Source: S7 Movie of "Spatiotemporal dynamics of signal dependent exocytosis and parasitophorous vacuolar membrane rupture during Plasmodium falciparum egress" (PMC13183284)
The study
The authors film live Plasmodium falciparum parasites inside human red blood cells, using fluorescent reporters to follow secretion from egress-specific vesicles (exonemes), the membrane of the parasitophorous vacuole (PVM), and exit of daughter parasites (merozoites).

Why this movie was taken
It is the inhibitor-treated counterpart of a long recording of untreated schizonts. Synchronized schizonts of the double-tagged line PfEXP2-mRuby3/PMX-SEP, isolated at about 44 h post-invasion, are kept in ML10, an inhibitor of Protein Kinase G (PKG). Left panel: transmitted light (DIC). Right panel: fluorescence. EXP2-mRuby3 (magenta) marks the PVM. PMX-SEP is the exoneme protease plasmepsin X fused to a pH-sensitive GFP, dark in acidic compartments (below about pH 6) and fluorescent at neutral pH; it is grey in the paper's figures, but its colour in this movie is not stated. Confocal imaging, one frame every 5 min for about 5 h (printed clock 00h00m to 04h59m). Scale bar 5 µm.

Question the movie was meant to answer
With PKG inhibited, what happens to the PMX-SEP signal, the PVM label and the infected cells over 5 h?

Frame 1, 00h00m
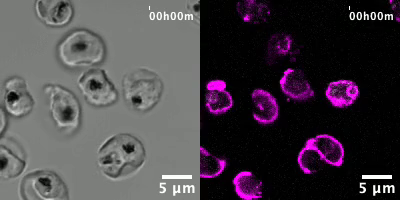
Each red blood cell here houses a late-stage parasite inside its own parasitophorous vacuole, and no host cell has lysed. EXP2, a pore-forming protein of the vacuole membrane, outlines most parasites as a nearly continuous rim, but an elongated parasite lacks it along one side and the lowest one pairs a thick arc with a sparsely labelled side. Dense hemozoin, the crystallised waste of haemoglobin digestion, sits inside each one, and one red cell carries two parasites, each with its own hemozoin and EXP2-lined outline. EXP2 also fills a pouch beside one parasite, probably an extension of the vacuole. Two cells show only weak, patchy EXP2, which could mean a different focal depth, lower expression or an altered membrane.

From other work, rising cGMP activates PKG, which triggers calcium release and exoneme discharge. The protease SUB1 then enters the vacuole, having been matured by plasmepsin X, and the vacuole and red cell membranes break in turn to free the merozoites. PMX-SEP should light up once it leaves an acidic store for a neutral space; in untreated schizonts of this line it appears as scattered puncta, from up to about three hours before egress. Here one parasite carries a faint PMX-SEP grain across its body, and the others show little or none, consistent with most exonemes still being loaded and acidic. With ML10 blocking PKG, the experiment asks whether secretion and rupture stay arrested, and how long the waiting cells hold together.

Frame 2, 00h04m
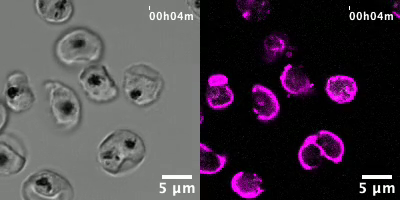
The schizonts remain held before egress over these five minutes. Every host cell is still intact, each parasite keeps its compact hemozoin, and PMX-SEP shows nothing beyond the faint grain already present, so there is no sign of new exoneme discharge. The interval is too short to credit ML10 with this, since untreated schizonts of this line can also wait an hour or more before egress.

EXP2 still lines the vacuoles, and the brightly filled pouch persists beside its parasite. The elongated parasite lacks EXP2 along much of one side in both frames. That gap need not be a hole: in earlier blood stages, EXP2 is excluded from micrometre-sized regions where the vacuole and parasite membranes lie tightly together (PMC7393353), and similar patterning could persist here. The internal EXP2 ring in another parasite has become indistinct, probably because the parasite turned or shifted through the optical section.

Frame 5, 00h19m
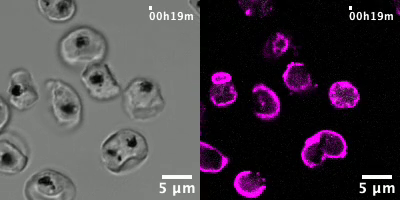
The schizonts are still waiting, with no host cell lysed, no merozoites freed and no new PMX-SEP signal, but EXP2 has been rearranged in the doubly infected cell. The EXP2 band between its two parasites opened at one end by 00h09m and was largely gone by 00h14m. It has not returned, leaving one kidney-shaped outline around both. The vacuoles may have joined, or EXP2 may have been excluded where membranes press together. The hemozoin beside one parasite also changes its arrangement, so tilting through the optical section could explain the loss too. Whether each parasite keeps its own vacuole is therefore less secure. The outer EXP2 rim persists, which argues against egress-type rupture.

The pouch now shows EXP2 around a darker centre, suggesting a membrane-bound compartment; its label was too bright to resolve any interior at first, so this need not be a change. Another infected cell, the one carrying the faint PMX-SEP grain, has probably rolled, since its hemozoin moved to the opposite side, which would also change how its EXP2 is sectioned.

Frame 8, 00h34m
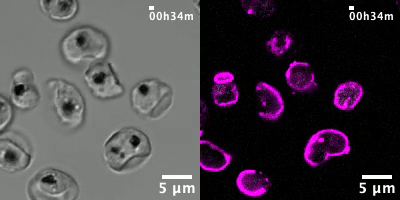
The schizonts remain arrested before egress at 34 minutes: no red cell has lysed, no merozoites are free, and PMX-SEP shows only the same faint specks, with no burst that would report exoneme discharge.

In the doubly infected cell, the thick EXP2 deposit at one end of the lost partition has thinned step by step to a compact spot just inside the rim. It may be the last of the partition membrane rounding up or being drawn into the outer membrane, which would favour joined vacuoles. However, one hemozoin crystal also looks more compact, so continued tilting remains possible. The outer rim stays unbroken.

The neighbouring infected cell is still rolling, as its hemozoin and the parasite-free part of its host cell swing round together. Its EXP2 changes from a mottled disc to a rim with a short inward spur, probably because the optical section now passes nearer the vacuole's middle and crosses an infolding.

The elongated parasite keeps its one-sided EXP2 gap without collapse or spillage, supporting stable patterning over a tear.

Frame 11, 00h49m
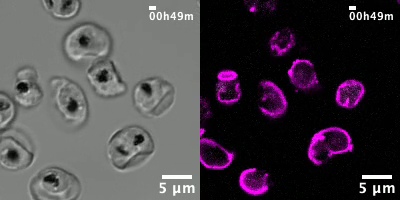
The schizonts stay arrested through 49 minutes: no host cell has lysed, no merozoites are free, and PMX-SEP still gives no burst that would report exoneme discharge. This fits continued PKG block, though the wait is not yet long enough to be proof.

In the doubly infected cell, the compact EXP2 spot did not keep shrinking. It met the rim by 00h44m and is now a broader patch reaching a short way inward, while the neighbouring hemozoin has changed shape. My suggestion of a remnant being steadily absorbed is therefore weaker; a mobile membrane fold, or tilting through the section, explains this as well. Joined vacuoles remain unproven.

The elongated parasite still has its EXP2 gap, and another parasite below it keeps a thick EXP2 arc on one side with only scattered spots opposite. Such stable asymmetry points to EXP2 patterning rather than progressive rupture. The pouch also persists, although the hemozoin of its parasite has shifted.

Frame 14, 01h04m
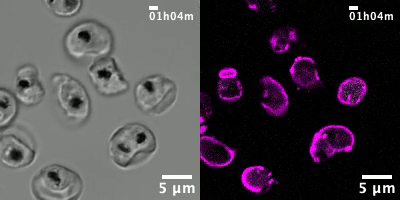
The schizonts remain arrested past one hour: every host cell is intact, no merozoites are free, and PMX-SEP gives no burst. The vacuole membrane is nevertheless still changing shape while egress is on hold.

In the lowest infected cell, the sparsely labelled side of the vacuole now carries short EXP2-positive projections pointing into the host cytoplasm. They appear faintly by 00h54m, look more like a beaded rim at 00h59m, then stick out again. They are probably mobile tubules or folds of the vacuole membrane, though motion through the optical section could contribute. Rupture is less likely, because the thick EXP2 arc opposite holds and no label scatters through the red cell. In the weakly labelled uppermost complete cell, EXP2 also regroups into clumps with a side lobe, without lysis.

In the doubly infected cell, the inward patch again resolves into a separate spot by 00h54m, favouring a mobile fold or a shifting section over steady absorption.

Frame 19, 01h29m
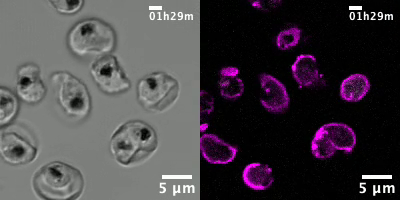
The schizonts remain arrested at nearly an hour and a half, with no host cell lysed, no merozoites free and no PMX-SEP burst. One parasite keeps a faint internal grain throughout; this could be a little PMX-SEP in a neutral part of the secretory pathway, but it does not rise as discharge would.

The doubly infected cell weakens the joined-vacuole idea. By 01h19m EXP2 again bounds the smaller lobe, running from the thick patch toward the notch between the parasites, and it is still there now. Lysed membrane would be unlikely to rebuild this way, so the partition was probably out of section or temporarily cleared of EXP2.

In the lowest infected cell, the projections shorten to a clump by 01h14m and then to faint beads, supporting mobile folds or tubules, although movement through the section remains possible. In the weakly labelled uppermost complete cell, EXP2 passes from a mesh with dark holes to a ring, while its hemozoin shifts, so this parasite is probably turning.

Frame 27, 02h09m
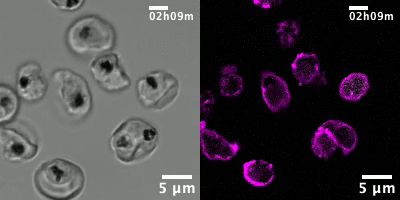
The schizonts remain arrested past two hours, with no host cell lysed, no merozoites free and no PMX-SEP rise, yet their vacuole membranes keep remodelling. In the elongated parasite, EXP2 spots appear along the bare side by 01h34m, join into a rim by 01h54m and now complete the outline. This corrects my "stable patterning": the gap was reversible, through EXP2 redistribution or a changing optical section, and a torn membrane would be unlikely to close so neatly. The lowest cell's sparse side also fills in.

In the doubly infected cell, the EXP2 partition still runs between the parasites to the notch, favouring separate vacuoles or a deep fold over lasting fusion.

EXP2 has faded gradually in most cells, as bleaching would do, but the pouch goes further: it nearly halves between 01h59m and 02h04m while its parasite's rim holds steady. Bleaching alone cannot explain that step; the pouch may be leaving focus, emptying or losing EXP2. In the weakly labelled uppermost complete cell, EXP2 breaks into patches, but its hemozoin blurs too, so defocus could explain this without rupture.

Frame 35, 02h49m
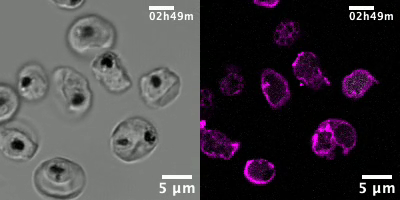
The schizonts stay arrested to 02h49m, with every host cell intact, no free merozoites and no PMX-SEP rise, but their vacuoles extend membrane into the red cell. In the parasite with the faint internal grain, an EXP2-positive nub appears by 02h24m, becomes a hooked tubule by 02h29m, persists to 02h44m, then shortens to a stub. It stays within the host cell, so this is probably a mobile vacuole tubule, not a leak, though part may have left focus. In a related parasite, P. berghei, motile tubular extensions of the vacuole carrying export proteins are known, mostly in younger stages (PMC4518229). The grain does not rise as exoneme discharge would.

The angular infected cell beside the weakly labelled uppermost one develops a clearer EXP2 tail into its narrow end, a short bright rod joined to the vacuole only by a haze, either another extension or a new optical section. In the doubly infected cell the partition persists, while EXP2 over the smaller lobe resolves into a thick ring around a dark centre, probably because the section now passes deeper.

The pouch-bearing parasite's rim has now faded too, which weakens my argument against bleaching; defocus or EXP2 loss remain possible.

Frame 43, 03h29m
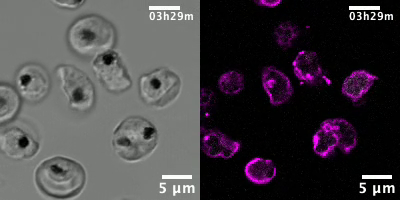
The schizonts stay arrested to 03h29m: no host cell has lysed and no merozoites are free, while the vacuole membranes keep folding. The grainy parasite's PMX-SEP signal does not rise, but its EXP2 rim thins by 03h24m on the side away from the clear host cytoplasm. A much fainter grain begins to strengthen in the cell below the round, formerly pouched one and in the smaller lobe of the doubly infected cell. This is far from a clear discharge, and EXP2 gathering in the same places could contribute.

In the doubly infected cell, EXP2 continues to bound the smaller lobe, and the thick deposit above the partition opens into small loops around dark centres, probably folds or pockets of vacuole membrane. The elongated parasite's inward EXP2 spot broadens into a knob, perhaps an infolding, as its host cell becomes more concave on that side. In the angular cell, EXP2 gathers from 03h09m into thick clumps along the vacuole's edge nearest the cell's narrow end. Its tail remains a separate short rod, pinched off or linked out of focus.

The faded pouch-bearing parasite regains an even, rounded EXP2 outline, so permanent EXP2 loss or bleaching no longer explains the rim's fading well; defocus or turning fits better. Its pouch has not clearly returned.

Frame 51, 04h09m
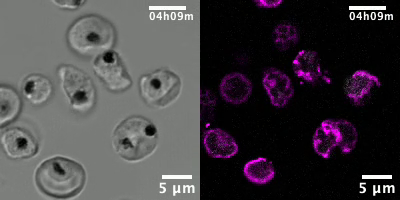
The round parasite once beside the pouch now appears to lose its host cell without egress. Between 03h54m and 03h59m the host margin that surrounded it disappears in one step, leaving a smaller, crisper body. Its EXP2 outline becomes a dimmer, smooth ring, about 4.8 µm across before and 5.8 µm by 04h09m. Loss of host haemoglobin with vacuole swelling could explain this, as could turning or settling through the section. The ring is continuous and PMX-SEP stays absent there, so this is neither completed egress nor visible exoneme discharge.

The cell below keeps its host outline, but its lobed EXP2 rim rounds into an oval between 03h59m and 04h04m. In untreated schizonts of this line, rounding precedes vacuole rupture. Its faint PMX-SEP grain is also slowly strengthening, which could mean slow release or loss of acidity in its stores.

In the grainy parasite, EXP2 is missing along one side from about 03h44m and has not returned, while the PMX-SEP grain extends into the bare area. This could be a local opening or EXP2 exclusion, since an earlier gap elsewhere closed; the host cell around it looks intact. The elongated parasite gains internal EXP2 folds, and the doubly infected cell's partition thickens, showing continued membrane remodelling.

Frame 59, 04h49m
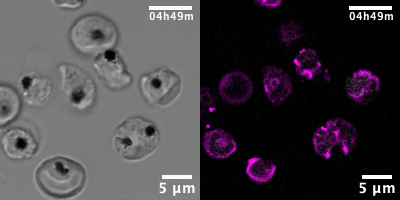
The round infected cell changes again without releasing merozoites. Its parasite body kept a crisp edge until 04h44m, then lost much of that contrast within five minutes, exposing a grainy interior. Neighbouring cells stay sharp, so a general focus shift is unlikely. The host margin was already gone by 03h59m, so this later step may be the vacuole's contents loosening or mixing with what surrounds it, although local defocus remains possible. EXP2 still forms a smooth, continuous ring about 6 µm across, so the vacuole membrane has not visibly broken.

PMX-SEP does change, but slowly. In the cell below, faint grain across the parasite climbs from about 04h14m to reach nearly the level of the parasite that was grainy from the start, while its EXP2 rim persists around an inner haze. A weaker rise continues in the smaller lobe of the doubly infected cell. Gradual secretion, or stores losing acidity as arrested parasites age, could each explain this; it is not a sudden, field-wide discharge. The round cell shows no such rise.

In the smaller lobe, EXP2 loops break into inward spurs by 04h24m, perhaps folds between developing merozoites. The elongated parasite's internal fold now resolves into a small ring, suggesting a pocket or tubule cut across. The grainy parasite's rim stays open on one side and its hooked tubule has extended again.

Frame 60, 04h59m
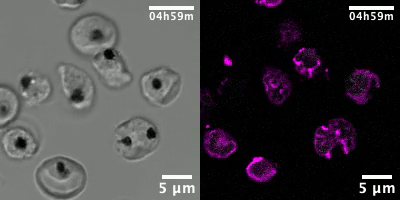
The round infected cell has now lost its vacuole membrane outline, the clearest sign of vacuole rupture in this movie. Its smooth EXP2 ring was whole at 04h49m; by 04h59m only faint fragments remain on one side, and a bright EXP2 clump lies about 2 µm outside the former ring. The membrane has probably torn and recoiled into that clump. In untreated schizonts of this line, the vacuole rounds, opens at a single site and can leave a similar compact EXP2 ball. A drifting membrane fragment cannot be excluded, since a smaller bright spot comes and goes beside the neighbouring cell. The parasite mass stays together with its hemozoin, so merozoites have not dispersed, though in untreated cells they too can stay together for minutes after the vacuole opens.

Apparent host loss and a wider, rounded vacuole preceded this rupture by up to an hour, far slower than the minutes seen without inhibitor, and no PMX-SEP signal accompanied it. Failure of an ageing schizont and a stalled escape from the PKG block both remain possible.

The cell below keeps its EXP2 rim and its strengthened grain, and the elongated parasite's internal ring breaks into spots. Most schizonts remain arrested at five hours, fitting sustained PKG block.

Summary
Plasmodium schizonts mature inside a vacuole within the red cell. In other work, PKG triggers exoneme discharge, and vacuole rounding and rupture then precede red cell rupture. Under ML10, most schizonts here stayed enclosed for five hours, with no merozoites dispersing.

Their vacuole membranes were not static. EXP2 reappeared along the elongated parasite's bare side by 02h09m, and the doubly infected cell's partition vanished by 00h14m and was back by 01h19m; turning through the optical section may explain part of both. An EXP2 tubule extended from the grainy parasite between 02h24m and 02h44m and again later, and that parasite lost EXP2 along one side from about 03h44m without recovery. Inward spurs appeared in the doubly infected cell from 04h24m. EXP2 faded gradually in most cells, as bleaching would do, and became patchier.

The pouch-bearing parasite fared differently. Its pouch dimmed abruptly at 02h04m, its host margin disappeared between 03h54m and 03h59m, and its EXP2 ring widened from about 4.8 to 6 µm. Its body lost contrast at 04h49m, and by 04h59m the ring was reduced to fragments near a bright clump. The neighbour below rounded its EXP2 rim by 04h04m but kept its rim and host outline.

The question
Mostly. PMX-SEP showed no abrupt or field-wide discharge. One parasite carried a faint grain from the start that never clearly rose. The cell below the round one gained a similar faint grain from about 03h to 04h30m, and one lobe of the doubly infected cell gained a weaker one, so the signal was not wholly static. Slow secretion, loss of acidity in ageing stores or spill-over from EXP2 could contribute. EXP2 still bounded most vacuoles while being redistributed and weakening (compare 00h00m, 01h29m, 03h29m and 04h59m). One vacuole apparently ruptured between 04h49m and 04h59m, after its host margin was lost, so arrest does not guarantee lasting integrity.

The movie alone cannot credit ML10 with the arrest, having no untreated cells or washout. The study's untreated recording, at the same interval and length, supplies the contrast: PMX-SEP puncta brighten in some schizonts and free merozoites accumulate within a few hours. It also shows EXP2 gaps, crescents and pouches, so those are not specific to ML10. The signal there persists, so the five-minute interval is unlikely to have hidden discharge throughout.

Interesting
1. One vacuole apparently failed about an hour after its host margin vanished, without visible PMX-SEP. In other work, parasites tolerate ML10 for about three hours, with little loss at four and clear decline by six (PMC7365400), so an overripe schizont may be failing; its rounding and recoiled EXP2 also resemble normal egress, so escape from the block is possible. Confidence is moderate for EXP2 outline loss and low for the cause and for host failure first. Test with faster imaging, a host-cytosol dye, osmotic protection, and SUB1 or protease inhibitors.

2. Faint PMX-SEP grain slowly strengthened in a few arrested parasites. PKG-independent leakage or loss of acidity could cause it. Confidence is low to moderate, because it is dim and overlaps EXP2. Test with separate channels, a second pH reporter and a surface-exposure assay for secreted PMX.

3. Arrested vacuoles seem to extend and retract EXP2-positive tubules (lowest cell from 00h54m, grainy parasite from 02h24m), resembling motile vacuole tubules known in P. berghei (PMC4518229). EXP2 also forms gaps, some reversible, and late spurs; exclusion from close membrane contacts is known in earlier stages (PMC7393353). Confidence is moderate that they are real and low on function, because cells turn. Test with rapid three-dimensional imaging, a general vacuole membrane marker and a parasite plasma membrane marker, with and without ML10.

